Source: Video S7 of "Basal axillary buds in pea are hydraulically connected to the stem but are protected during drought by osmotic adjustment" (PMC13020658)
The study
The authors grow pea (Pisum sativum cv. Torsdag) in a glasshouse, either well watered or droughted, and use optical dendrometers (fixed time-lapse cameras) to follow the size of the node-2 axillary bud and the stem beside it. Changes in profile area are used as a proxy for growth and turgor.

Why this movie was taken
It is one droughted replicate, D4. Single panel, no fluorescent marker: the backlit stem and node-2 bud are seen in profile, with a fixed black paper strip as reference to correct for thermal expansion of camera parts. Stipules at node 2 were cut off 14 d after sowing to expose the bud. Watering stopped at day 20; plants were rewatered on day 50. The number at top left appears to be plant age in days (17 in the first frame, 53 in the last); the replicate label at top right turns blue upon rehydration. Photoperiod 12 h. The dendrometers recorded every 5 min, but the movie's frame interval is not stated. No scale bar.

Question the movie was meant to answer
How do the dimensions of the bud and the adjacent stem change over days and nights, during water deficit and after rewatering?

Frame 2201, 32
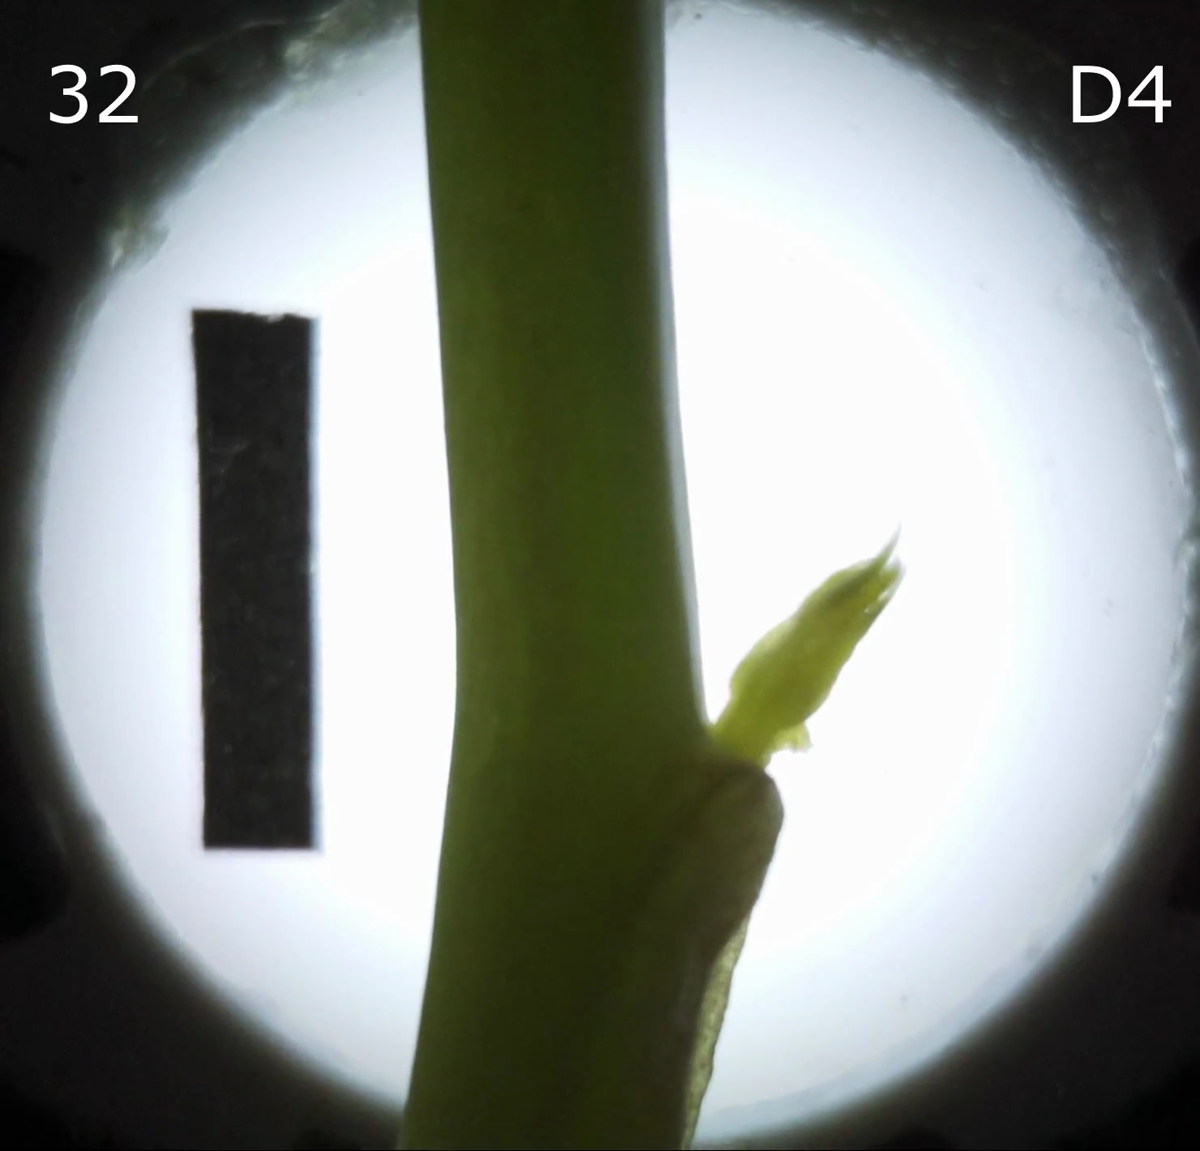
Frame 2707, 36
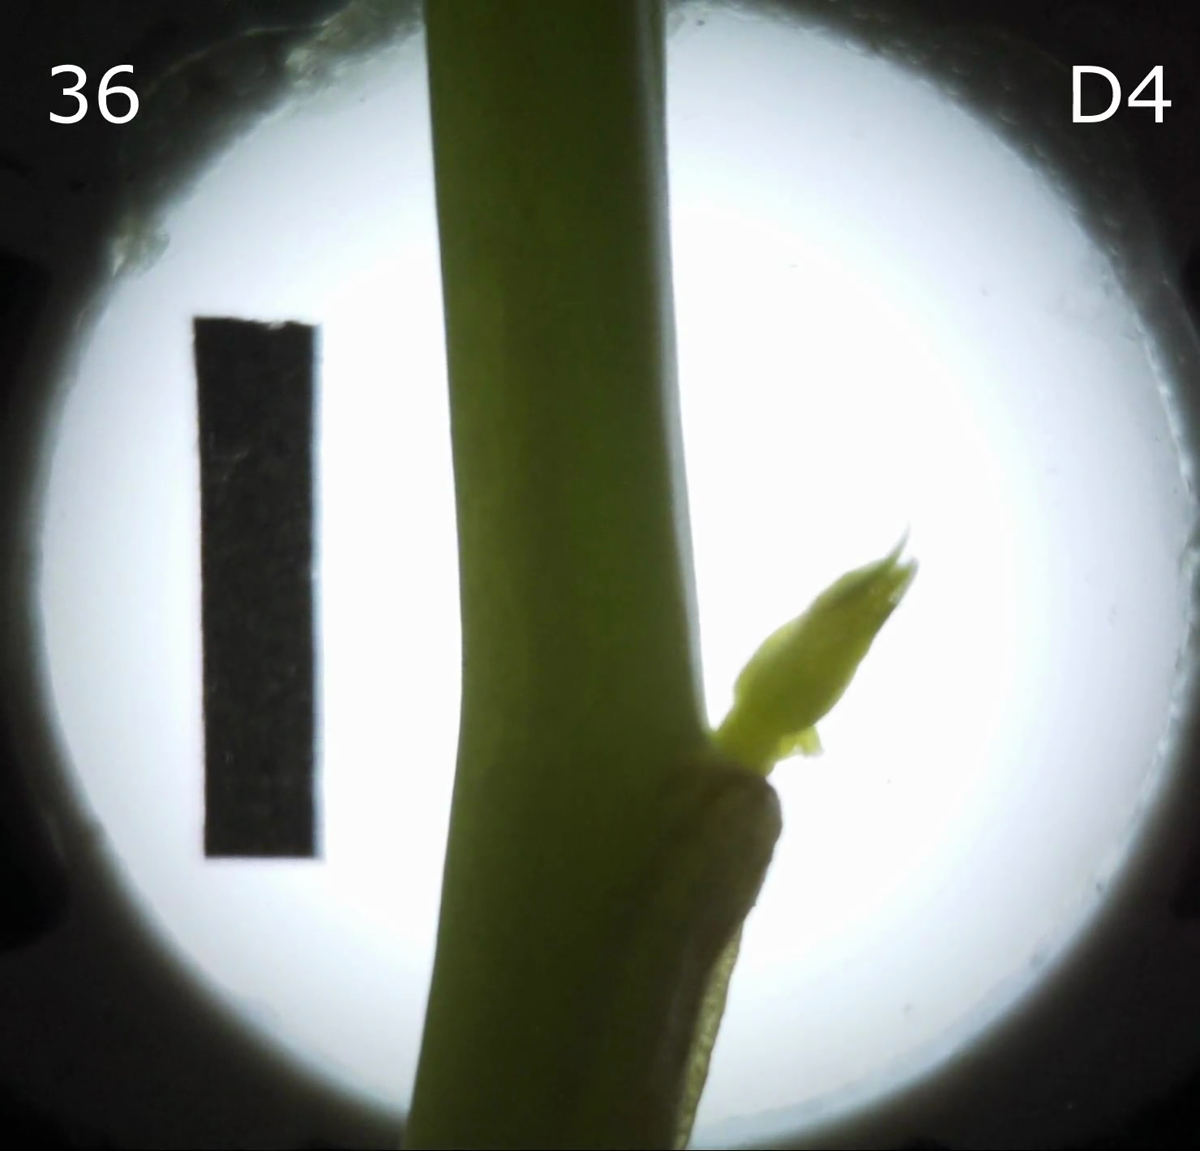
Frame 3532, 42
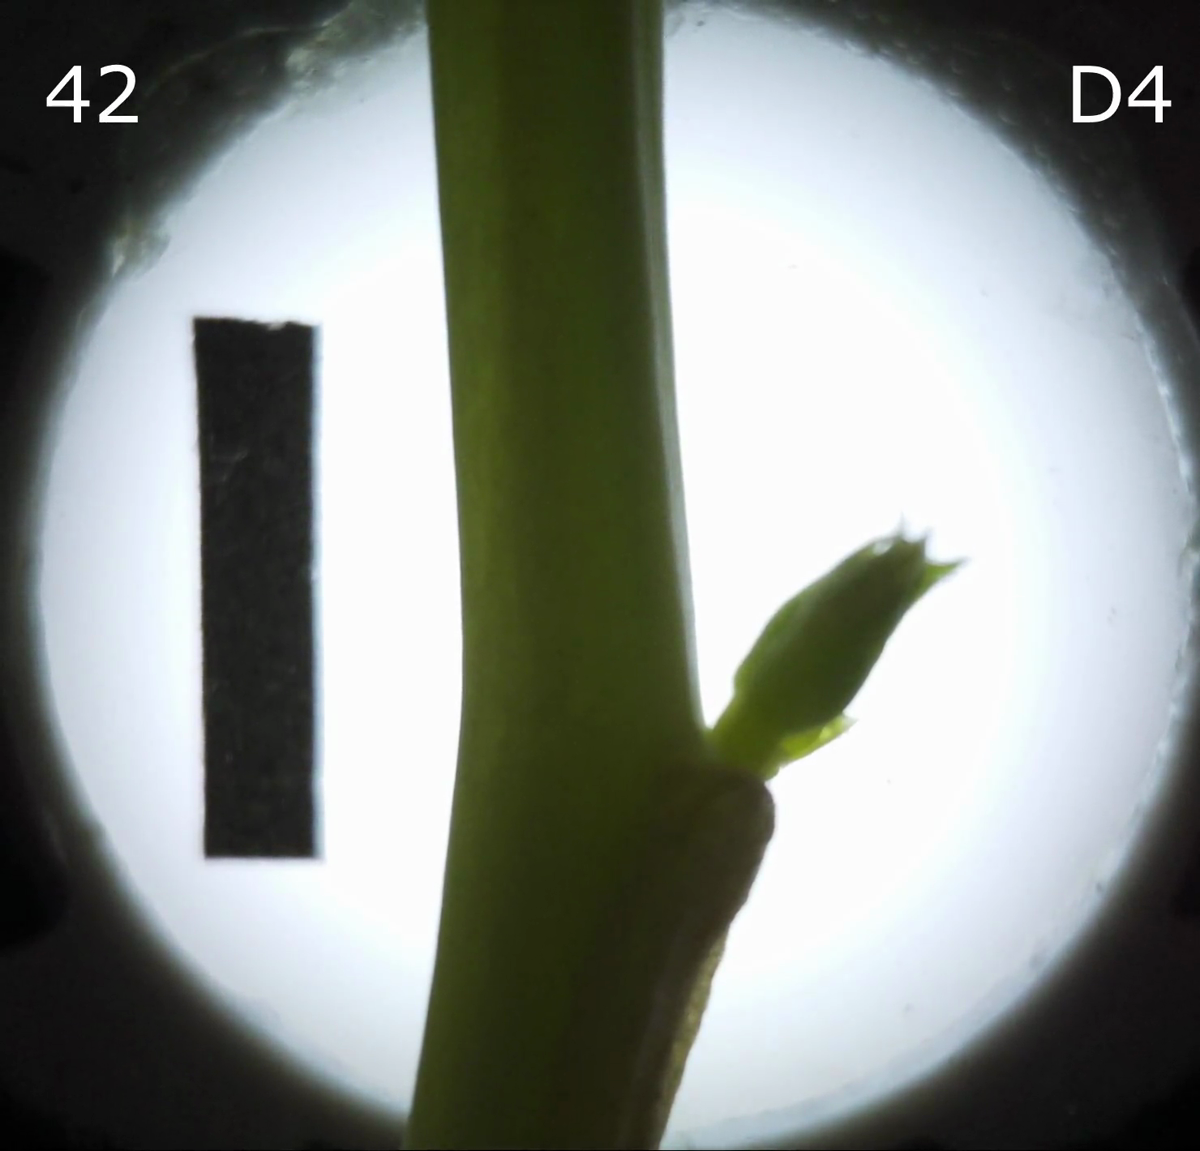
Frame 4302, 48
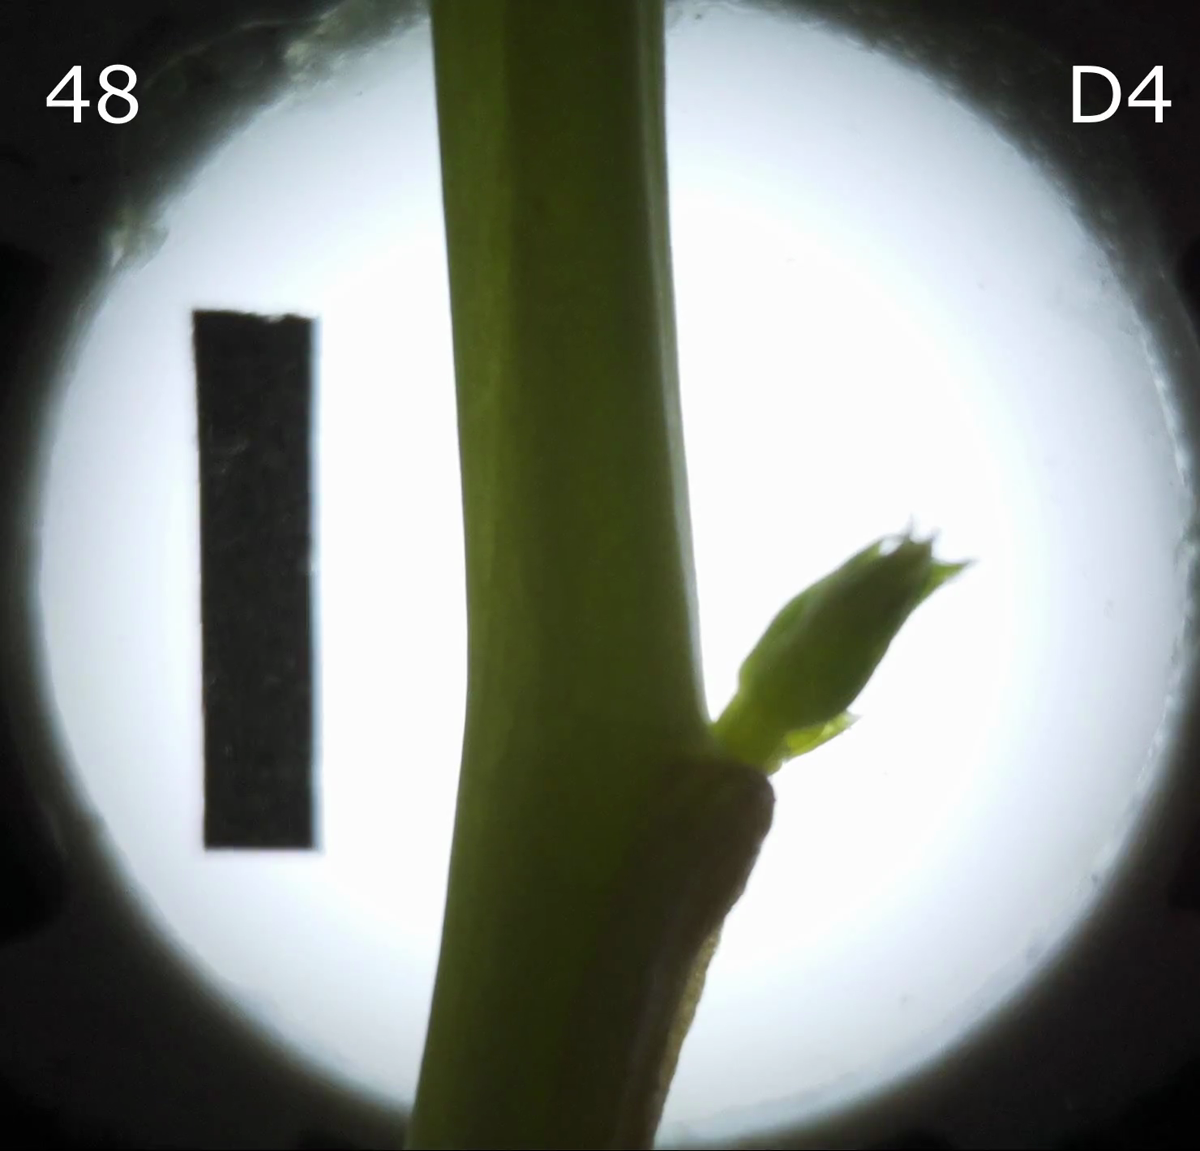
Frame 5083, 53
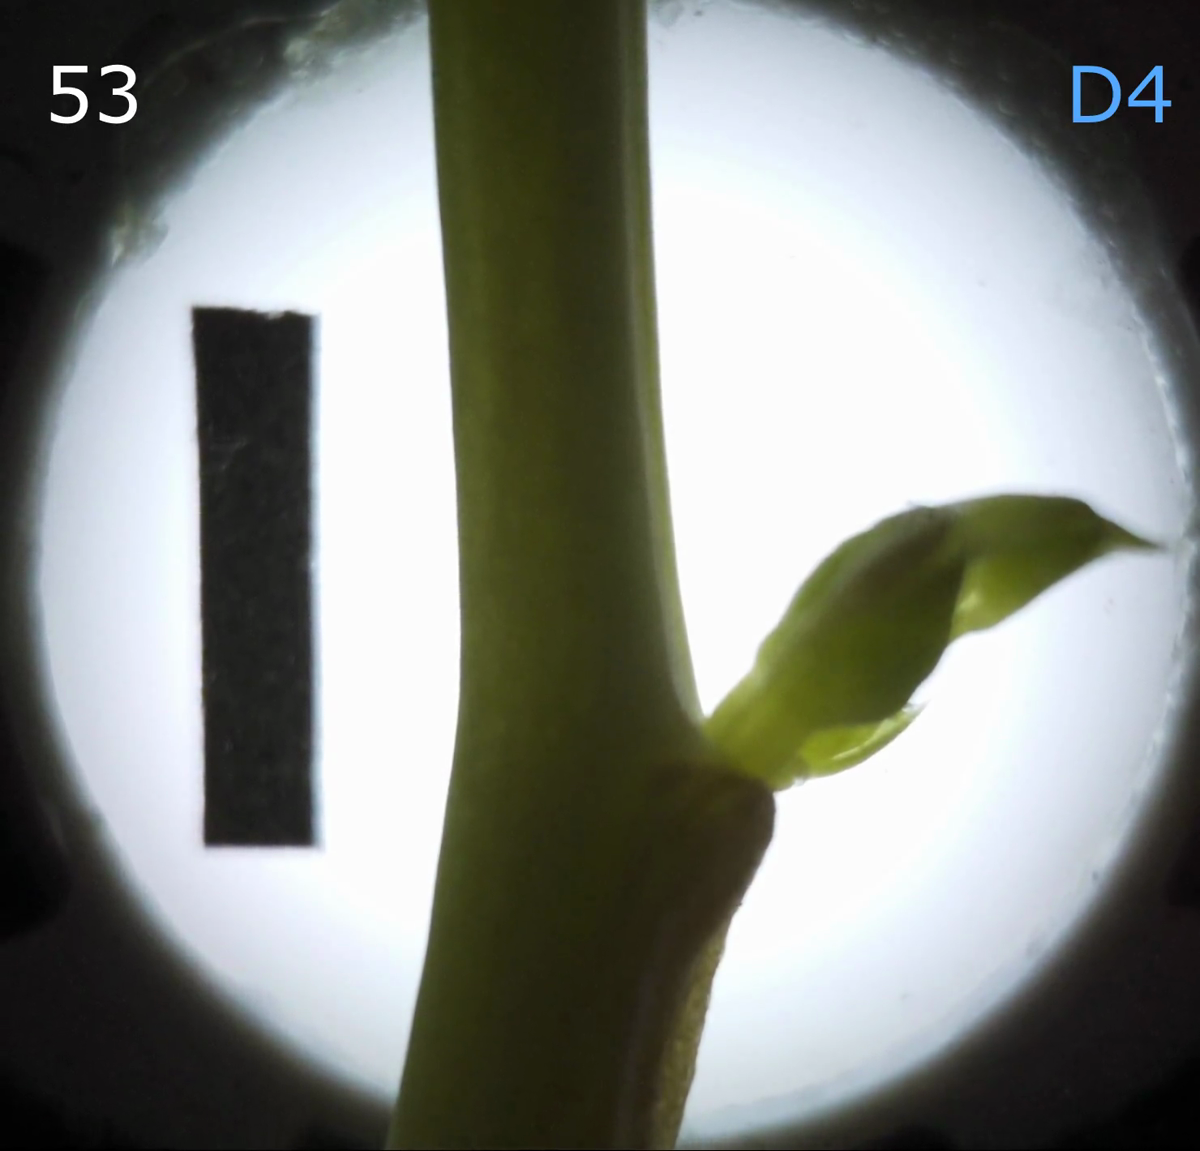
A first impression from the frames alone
The stem overshoots on rewatering, then loses the whole gain the same day and ends narrower than in drought. Frames and notes: the faceted stem swells by about eight percent, briefly exceeds its earlier maximum, loses the gain by the end of day 50 and by day 53 is about six percent narrower than on day 48. The bud keeps enlarging throughout. The water supply was thus good enough to fill the tissue, yet the tissue could not hold it. Inference: membrane damage or cell rupture during rapid rehydration, collapse of cortex around a hollow pith, or renewed water loss to a shoot whose stomata no longer close. The notes report a similar swell then narrowing in D3 and D5, with D2 largely keeping its gain.

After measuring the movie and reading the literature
Rewatered pea stems swell, then lose the gain
Within hours of rewatering, all five droughted pea stems swelled back to about their former width, and three of them then lost most or all of that gain above the bud while the bud kept growing.

The cause of this event cannot be tested from the movie: membranes, xylem, stomata and the canopy are not seen. The event itself is real. After rewatering, the D4 stem above node 2 widens to 105.3% of its starting width, just past its earlier 104.0%, falls to 98% by about the end of day 50, and ends at 92-95%. Compared night with night it ends about 4% narrower than in drought, though only 0.5% just above the node. The last daytime dip is partly shared with the well-watered plant W2. The reference strip is steady.

All five droughted plants swell; three (D3, D4, D5) lose most or all of the gain, D1 part and D2 little. Only D4 and the top of D3 end narrower than in drought. One well-watered plant, W2, shows no swelling. The authors report the main result, 'rapidly lost water after transient rehydration', and plot it in Fig. 1a. I found no cause offered for the loss.

Two details appear to be unreported. First, the loss grows with distance above the node in the three plants that lose most, but not in D1 or D2. Below the node four of five keep or increase their gain, even when only the edge opposite the petiole stub is used; in D5 that edge falls back. Second, D4 and D5 become clearly more translucent around peak width, by 25% and 54% against 3-4% in drought; D1 does so weakly, D2 and D3 not. It does not predict which stems lose width.

I first thought the loss happened in light only. A direct count is against that: four of five plants also lose 1-4% on the first night, and only D2 recovers then. Small night recoveries return on the next two nights. A shoot drawing water faster than damaged xylem supplies it still fits best, given that drought reached -2.09 MPa, past the roughly -1.7 MPa at which the cited work puts failure of pea xylem, and that recovery was incomplete. Leaking cells fit the first-night loss and the translucency better, but not D3, nor the continuing daily rhythm. Change of stem shape adds uncertainty, because D4's facets disappear at the peak and do not return in the same form, so width is not volume.

Bagging the canopy after rewatering, dye uptake across node 2, and vital staining of cortex at the peak would separate these explanations.

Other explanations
1. Membrane damage or rupture on fast rehydration, with water entering air spaces (about 0.25). For: loss continues into the first night in 4 of 5 plants; light transmission rises far above drought values in 2 of 5 (D4 25% against 4%; D5 54% against 3%) and less clearly in D1 (16% against 10%). Against: D3 loses its gain with 9% against 8%; D1 brightens and keeps most of its gain; oscillation persists; the brightening reverses within about a day. Needs vital stain or leakage tests; cannot be run here.

2. Water moving to growing bud or basal tissue (about 0.12). For: the bud grows throughout, bud osmotic potential was -5.63 MPa before rewatering, and tissue below the node holds or gains width in 4 of 5. Against: the stem nearest the bud loses least in D3 and D4. Not tested by measuring bud volume.

3. Change of cross-section, pith collapse or twist (about 0.15). For: D4 facets vanish at the peak and do not return in the same form, and one side view cannot give area. Against a whole-stem rotation: all five plants peak within frames 4600-4636, and D4 keeps its width below the node. Twist of the internode is not excluded.

4. Camera artefact (under 0.02). Against: strip width and brightness steady.

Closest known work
Nearest: PMC13020658, the source (opened). It states and plots the transient rehydration, the rapid loss and the bud growth. Left as new: the height pattern (3 of 5 within the internode; 4 of 5 retained below the node) and the transient brightening (2 of 5 clear).

PMC11638109 (opened in part): wheat roots do not functionally refill emboli after rehydration. Bears on poor resupply; other organ and species, no stem width. It notes that water-filled xylem transmits light and embolised xylem does not.

PMC13181395 (opened in part): soybean root cortex dies in drought yet plants rehydrate before embolism. Bears on cell damage; roots, not stems.

PMC9467656 (not opened): optical dendrometers used to follow transpiration in non-stressed plants including a herb.

PMC13467730 (not opened): in rewatered quinoa, roots recover before stomata reopen.

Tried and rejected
Camera drift, thermal scaling, exposure: rejected.

My first reading, that the loss falls mainly in light and pauses at night: withdrawn after a check, since four of five plants lose width on the first night too.

Height gradient as a general rule: narrowed to 3 of 5.

Translucency as a predictor of loss: rejected (D3 loses with almost none, D1 brightens and keeps most). Translucency also depends on the region sampled in D1, and W2 varies by up to 25% over its growth.

Measurement faults: strip height failed and was not used; soil lands on the D3 strip, so its earlier width was used; soil and a hand spoil D1 and D3 rows near frame 4564; the first below-node widths were noisy and redone; one script failed.

Literature: seven searches gave no close stem-rewatering match; an eighth returned mostly unrelated wilt-disease papers.

